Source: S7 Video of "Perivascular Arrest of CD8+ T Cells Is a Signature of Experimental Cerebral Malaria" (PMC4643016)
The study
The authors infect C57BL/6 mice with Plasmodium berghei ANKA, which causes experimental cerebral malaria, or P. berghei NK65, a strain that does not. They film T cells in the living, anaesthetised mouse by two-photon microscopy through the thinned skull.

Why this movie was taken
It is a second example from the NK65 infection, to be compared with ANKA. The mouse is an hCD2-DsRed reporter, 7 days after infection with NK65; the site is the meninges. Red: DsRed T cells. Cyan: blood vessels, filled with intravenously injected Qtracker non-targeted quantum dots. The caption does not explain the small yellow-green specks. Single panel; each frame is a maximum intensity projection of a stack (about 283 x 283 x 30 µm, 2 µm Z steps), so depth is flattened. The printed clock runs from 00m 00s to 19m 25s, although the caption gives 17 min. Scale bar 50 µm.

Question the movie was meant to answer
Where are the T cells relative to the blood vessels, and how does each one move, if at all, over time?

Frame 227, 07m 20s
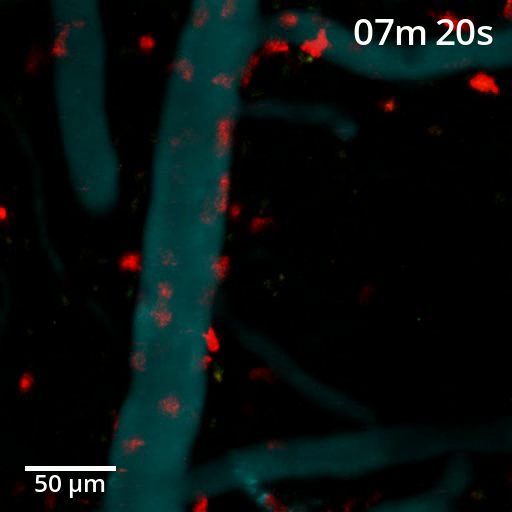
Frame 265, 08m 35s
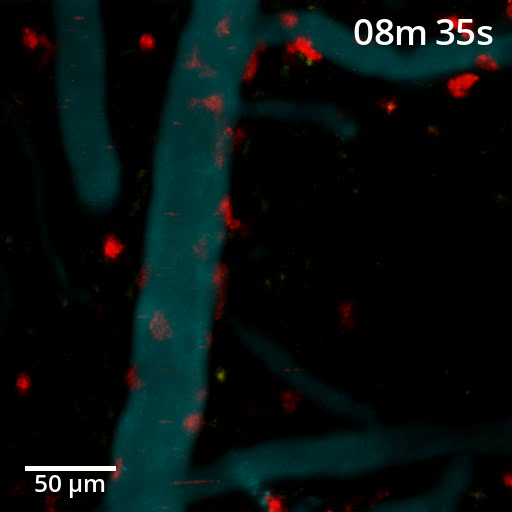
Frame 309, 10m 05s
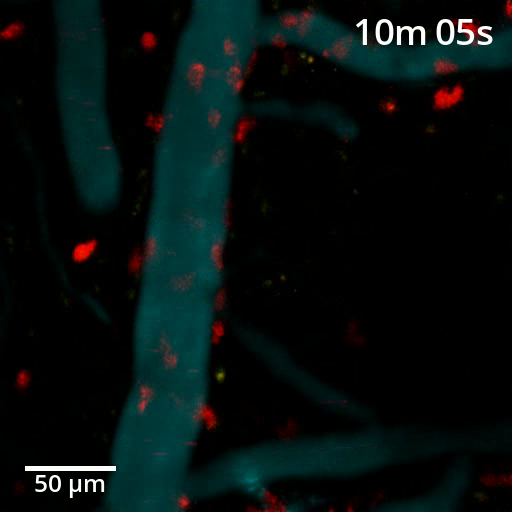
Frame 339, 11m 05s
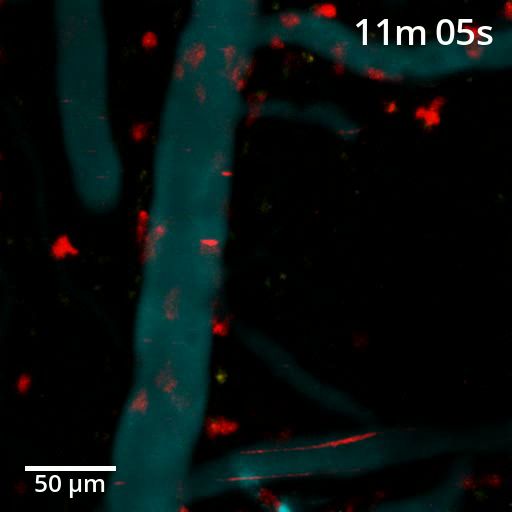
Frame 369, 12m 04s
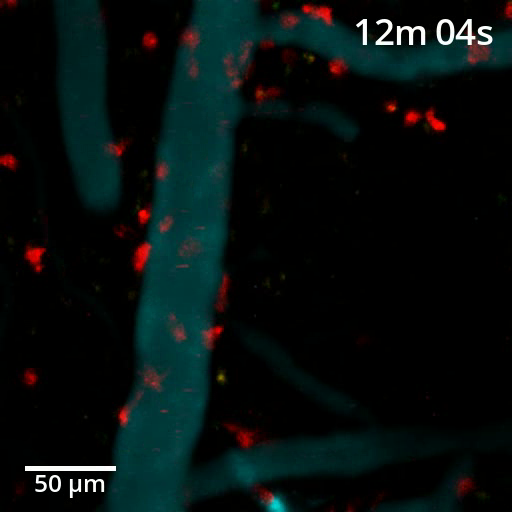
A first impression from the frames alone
A brighter stretch of plasma seems to move slowly down the left microvessel toward the trunk, possibly behind a dim T cell, before the T-cell file forms. Seen: this vessel is only a faint line for most of the early movie. At about 08m 04s its upper part is more visible. By 09m 19s to 10m 20s a short, thicker and brighter stretch lies lower down, closer to the trunk. It is hard to see again by 11m 05s. A very faint DsRed haze seems to sit just ahead of it at 08m 35s to 09m 50s, near the detection limit. Known: a white cell in a capillary moves more slowly than plasma and disturbs the plasma and red-cell column around it. Inference: a T cell may have squeezed through with a plasma-rich stretch behind it, about two minutes before the sausage-shaped T cell appears in the same vessel. If so, this is a luminal route with stop-start flow. The notes describe the later T cells but not this earlier plasma change.

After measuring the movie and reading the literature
A moving plug creeps through a brain-surface capillary
In one malaria-infected mouse, a faintly red plug, probably a white blood cell, creeps for about eight minutes along a hair-thin vessel at the brain surface, and the plasma behind it brightens until the plug reaches the larger vessel.

A thin vessel beside a large trunk carries a faint line of labelled plasma. The first reader saw part of it brighten and suspected that a dim T cell had squeezed through. The moving pattern is real. The cell type and the stop-start flow are not proven: they need line scans, raw depth data and a cell marker.

Straightening the vessel over time shows one plasma-free gap, about 17 um long, travelling some 140 um to the trunk at about 17 um/min. A weak red signal moves with it, mostly in its rear part: 2.07 grey levels, against 0.15-0.47 at the same places six or more time points away, but 2.17 two time points later. Plasma behind the gap doubles in brightness at unchanged width, so the vessel has not visibly swollen; fewer red cells per length is the likely meaning. Stationary bands suggest halted blood, though fixed depth differences could give bands too. The column drops in one step twice, once as the gap passes a bend and once as it reaches the trunk. A large neighbour vessel is steady, but two faint control regions also dim over the same minutes, more gradually in the faint vessel, so slow focus change may add to the dimming.

Plugs recur in two of three comparable movies: four plugs counted in all, each with DsRed. In S6 (NK65) one moves at 12.9 um/min. In S5 (ANKA) one cell goes up a capillary at 8.0 um/min and another comes down the same one at 15.1 um/min, which favours crawling unless flow reversed. Three thin vessels in S4 showed none. The plasma signature does not repeat in the same form: brightening behind the plug is clear in one of four, it is ahead in both S5 cells, and S6 lacks a clear doubling. The S6 column drop comes long after its plug arrived, so release at exit was seen once.

The S7 cell is far dimmer than later T cells there and may be another leukocyte. There is no uninfected movie, so nothing here is shown to be specific to malaria.

The paper does not describe this in the passages read. Fig 4 and S13 Fig do not show it, and tracking ignored cells inside the vessel mask. Leukocyte plugging of brain capillaries is known. The nearest malaria paper reports luminal T cells crawling at about 3 um/min in venules, without complete obstruction. What is left as new is the moving full-width plug in thin vessels: a new case of a known kind.

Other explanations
1. Non-T leukocyte with weak autofluorescence or bleed-through (about 30%). For: S7 red is 10-40 times dimmer than later cells; S5 has a moving dark band without clear DsRed. Against: 3 of 4 plugs (S5 two, S6 one) become plainly DsRed, and dim in the stretch where the vessel is also dim, as depth would do.

2. Packed red cells or a small clot, alone or in front of a leukocyte (about 15%). For: it excludes dye too; red sits only in the rear of the gap. Against: steady travel over about 140 um with red moving along.

3. Perivascular cell shading or squeezing the vessel (about 5%). Against: loss of plasma signal fills the profile, and the column changes on one side of it.

4. Focus, laser or compression artefact for the whole event (under 3%); slow focus change contributing to the later dimming (about 30%). For: two faint control regions dim over the same minutes. Against, for the event: a travelling front in green and blue, and drops at 2 of the many 12-frame keyframes.

5. Passive slow carriage by weak flow (about 40%). For: S7 and S6 plugs both move toward the large vessel. Against: bands behind the S7 plug stay still while it advances (but fixed depth differences could also give bands); S5 cells go both ways.

6. Crawling against flow, with the bright side downstream and plasma-skimmed (about 20%; overlaps with crawling). For: red-cell-poor plasma is expected downstream of a leaky plug. Against: the apparent fast arrival from the far end at t50.

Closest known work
Nearest opened: PMC4256476 (passages read): in experimental cerebral malaria CD8 T cells crawl on postcapillary venule walls at about 3 um/min, arrested leukocytes narrow venules, and 'complete vascular obstruction was not observed'. Same: intraluminal leukocytes hinder flow in malaria. Left as new: full-width moving plugs in thin vessels, with a plasma-column change in one of them.

PMC4643016 (source, opened at passages): same movies; perivascular T cells only.

PMC5131904 (opened at passages): CD8 T cells arrest or crawl slowly on luminal and outer surfaces; myelomonocytic cells accumulate in a capillary. No plasma-column dynamics in the passages read.

PMC4102563 (opened at passages): monocyte rolling and adhesion in large postcapillary venules with free flow.

PMC8962364 (opened at passages): states that leukocyte plugging contributes to brain capillary stalling; the general phenomenon is known. PMC10495839 (opened at passages): brief capillary stalls by two-photon imaging.

PMC5821889 (abstract only): CD4 T cells migrate inside glomerular capillaries; same kind of movement, other organ.

PMC6508667 (neutrophil plugs in Alzheimer mice): could not be opened.

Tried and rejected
Vessel dilation (FWHM unchanged). Whole-event focus or laser drift (travelling front, large neighbour vessel steady), but two faint controls do dim, so slow focus change is not fully excluded for the dimming. Compression keyframes (every 12 frames). Red as background (low at shifts of 6 or more time points, not at +2 and +4). Two other thin vessels in the main movie and three in S4 traced: no comparable clean travelling gap. Leftover cell in S6 moving back at 5 um/min (t57-66) may be a different, perivascular cell and was not counted. The claim that release at exit repeats in S6 was dropped on timing. Flow direction not measurable at 14.75 s per stack.

